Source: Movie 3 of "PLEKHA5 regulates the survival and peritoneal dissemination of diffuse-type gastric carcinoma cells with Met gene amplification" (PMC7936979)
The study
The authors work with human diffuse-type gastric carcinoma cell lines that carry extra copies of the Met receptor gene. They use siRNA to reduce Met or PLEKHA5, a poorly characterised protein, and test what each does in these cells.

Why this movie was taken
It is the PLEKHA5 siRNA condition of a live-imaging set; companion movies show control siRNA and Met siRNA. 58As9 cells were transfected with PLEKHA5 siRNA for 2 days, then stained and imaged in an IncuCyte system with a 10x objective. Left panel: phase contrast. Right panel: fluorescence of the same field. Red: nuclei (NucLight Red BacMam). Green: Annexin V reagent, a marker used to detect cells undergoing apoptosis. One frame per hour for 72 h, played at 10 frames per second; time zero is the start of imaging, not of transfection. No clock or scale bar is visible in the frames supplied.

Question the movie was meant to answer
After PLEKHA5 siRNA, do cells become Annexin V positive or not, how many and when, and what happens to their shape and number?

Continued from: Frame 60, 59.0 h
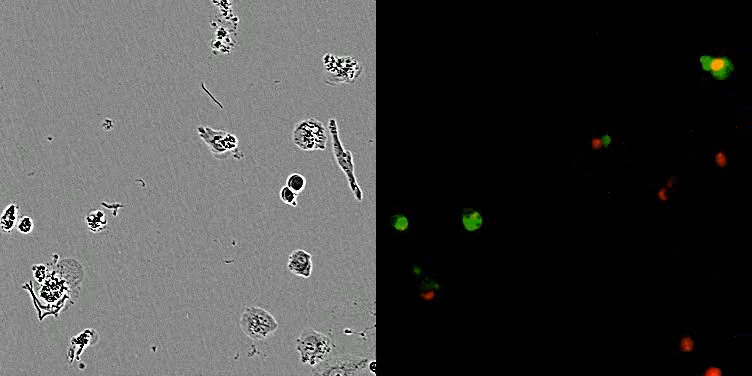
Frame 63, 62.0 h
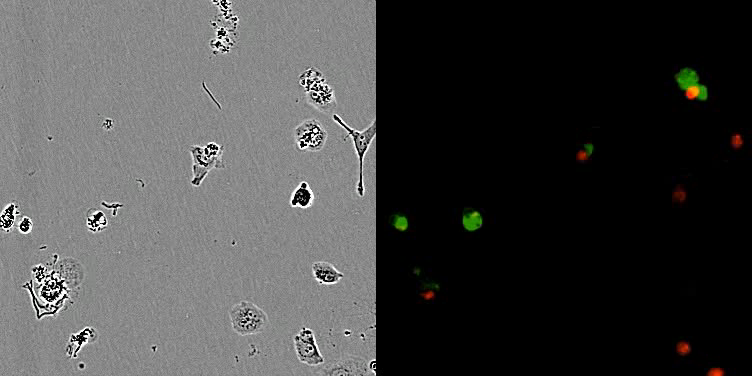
The cell that broke out of prolonged mitosis does not produce two separate daughters. At 60 h one compact body bears a cluster of blebs, which extends further by 61 h and is mostly drawn back by 62 h. The crescent and faint nuclear piece give way to a single rounded label that dims. This weakens unequal division and leaves two readings. Mitotic slippage with furrow regression would leave one polyploid cell, but a returning interphase nucleus should enlarge, whereas this label covers only about half its area before mitosis. Slow death after failed mitosis would fit the blebbing, small nucleus and fading label; Annexin V is still absent, which counts against it without excluding it, since one fragmented cell earlier here barely bound it.

No new cell becomes Annexin V-positive. The spindle cell grows a third arm from its nuclear region, becoming tripolar. Its sister swaps one long protrusion for another, still carrying its corpse. The labelled cell bearing the oldest corpses migrates with them to the vacuolated cell. Below, an unlabelled cell rounds, then respreads by 62 h, another reversible rounding.

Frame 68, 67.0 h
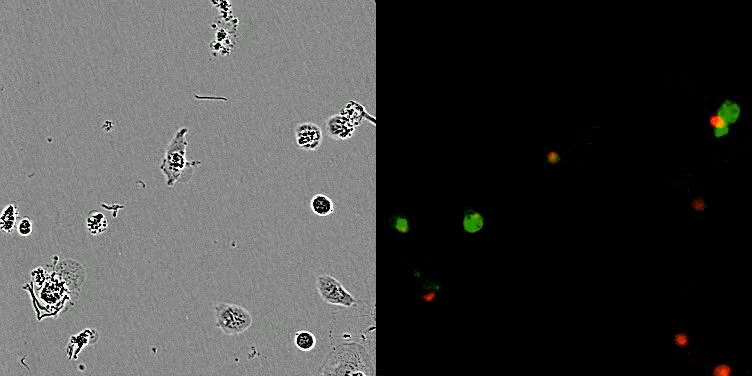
The cell that left prolonged mitosis draws in its remaining blebs and becomes one smooth, round body by 64 h, staying that way through 67 h. Its dim nuclear label remains single and small, about half its area before mitosis, and it binds no Annexin V roughly eight hours after apparent exit. The smooth outline shows that the blebbing was not immediate disintegration, but the cell neither respreads nor enlarges its nucleus, so survival after slippage and slow death remain open.

A labelled cell near the lower edge contracts from 63 h, blebs through 65 h and is round by 66 h. It remains Annexin V-negative, so mitotic entry, reversible rounding or early death are all possible. No new cell becomes Annexin V-positive.

The migrating daughter keeps its corpse, whose signal, now only about a quarter of that before pick-up, shifts from one side of the nucleus to the other within the cell's outline. This strengthens engulfment, although attachment above the cell remains possible. Its tripolar sister leaves view by 64 h; a process, probably its own, returns at 66 h and reaches the cell bearing the oldest corpses by 67 h. A very broad cell also spreads into view below.

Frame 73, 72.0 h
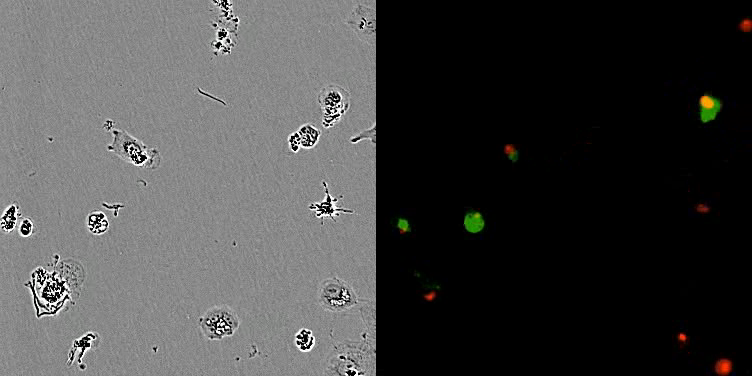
The cell that left prolonged mitosis now collapses into a spiky form. Round until 69 h, it turns angular at 70 h, and by 71-72 h its body has crumpled among many thin, stiff processes while its dim nuclear label narrows to a short bar. A weak attempt to respread is possible, but no thin spread margin forms and the nucleus shrinks, so death after failed mitosis is now at least as likely as survival by slippage. Annexin V is still absent; in the companion control-siRNA movie a cell with this spiky shape had a fragmented nucleus and stayed Annexin V-negative for many hours, so absence does not prove life.

The lower rounded cell probably enters apoptosis. It never divides, and by 72 h its body is lumpy and its nuclear label has shrunk to about half its area as a bright spot. Earlier deaths showed condensation before Annexin V, but recording ends too soon to test this.

No new cell binds Annexin V. Both corpse-bearing cells keep their cargo; one repositions its nucleus over the corpses, so the overlapping signals are not its own death. The vacuolated cell becomes two-lobed from about 69 h as a granular body, probably the corpse passed to it earlier, re-emerges alongside, so that corpse was probably stuck to it or only partly enclosed. Death here stays asynchronous.

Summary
Phosphatidylserine normally stays on the inner face of the plasma membrane. Dying cells expose it, so they bind Annexin V. In this sparse 58As9 population, four cells were already positive at 0 h. Six more became clearly positive, at uneven intervals: a process-bearing cell (4 h), one of two neighbours that fragmented together (5 h), a binucleate cell (17-18 h), then single cells at 33-34, 48 and 52 h. The second neighbour fragmented with barely detectable signal. In the best-resolved deaths, cells contracted, sometimes with nuclear condensation, an hour or so before detectable Annexin V, as expected for apoptosis. Several corpses later swelled, blistered or lost signal, probably through secondary necrosis, and some were picked up by living cells.

Other cells stayed adherent and motile, and many rounded and respread without dying. One labelled cell divided (40-45 h). Another, with two unequal nuclei, stretched and recoiled repeatedly, rounded at about 44 h and held a plate-like nucleus until about 58 h. It left mitosis without lasting daughters, stayed small and round, and crumpled into a spiky form by 71-72 h, still Annexin V-negative.

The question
After PLEKHA5 siRNA some cells do become Annexin V-positive: four before imaging and six clearly during it, plus one faintly. Death is asynchronous and incomplete. Dying cells shrink, round and often bleb, whereas survivors range from broad to spindle-shaped. The population does not expand: cells and debris cover about 10% of the field at 0 h and 11% at 72 h, with one completed division. In the companion control field coverage rises from about 8% to 40%, with many divisions and only one clearly Annexin V-positive cell, from about 62 h; the Met siRNA field stays near 10% with several positive cells. Knockdown therefore goes with more death and little growth. Fading corpses, fragmented cells with little Annexin V and a probably dying cell at 72 h make the signal an undercount. One field per condition, migration across edges, deaths before 0 h, unmeasured knockdown and no rescue leave the strength and specificity of the effect unproven.

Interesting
First, one cell spent about 14 h in probable mitosis and left undivided (44-62 h). Three labelled control cells stayed rounded for only about 2-3 h, though control cells also become multinucleate after faulty division. PLEKHA5 associates with microtubules in other cells (PMC8458771), so a spindle role is worth testing, but unequal nuclei alone might explain the delay. The delay is clear; slippage or slow death afterwards is unresolved. Imaging histone and tubulin reporters every few minutes, with siRNA-resistant PLEKHA5, would test it.

Second, survivors carried corpses for many hours (33-72 h). One Annexin V-faded corpse was picked up, carried through a division and passed to a third cell; another lost about three-quarters of its signal within about ten hours of pick-up. Tumour cells may engulf dead neighbours, which would also mislead automated death counts. Carriage is clear; engulfment is only moderately likely. Confocal sections with a pH-sensitive corpse dye would separate it from surface sticking.

Third, the cell with unequal nuclei repeatedly elongated, tethered a distant front and recoiled (25-40 h), its nuclei deforming with it. The nucleus-bearing body may follow the front poorly. The cycles are clear; their cause is uncertain. Traction-force imaging with mild myosin inhibition, in control and knockdown cells, would test it.

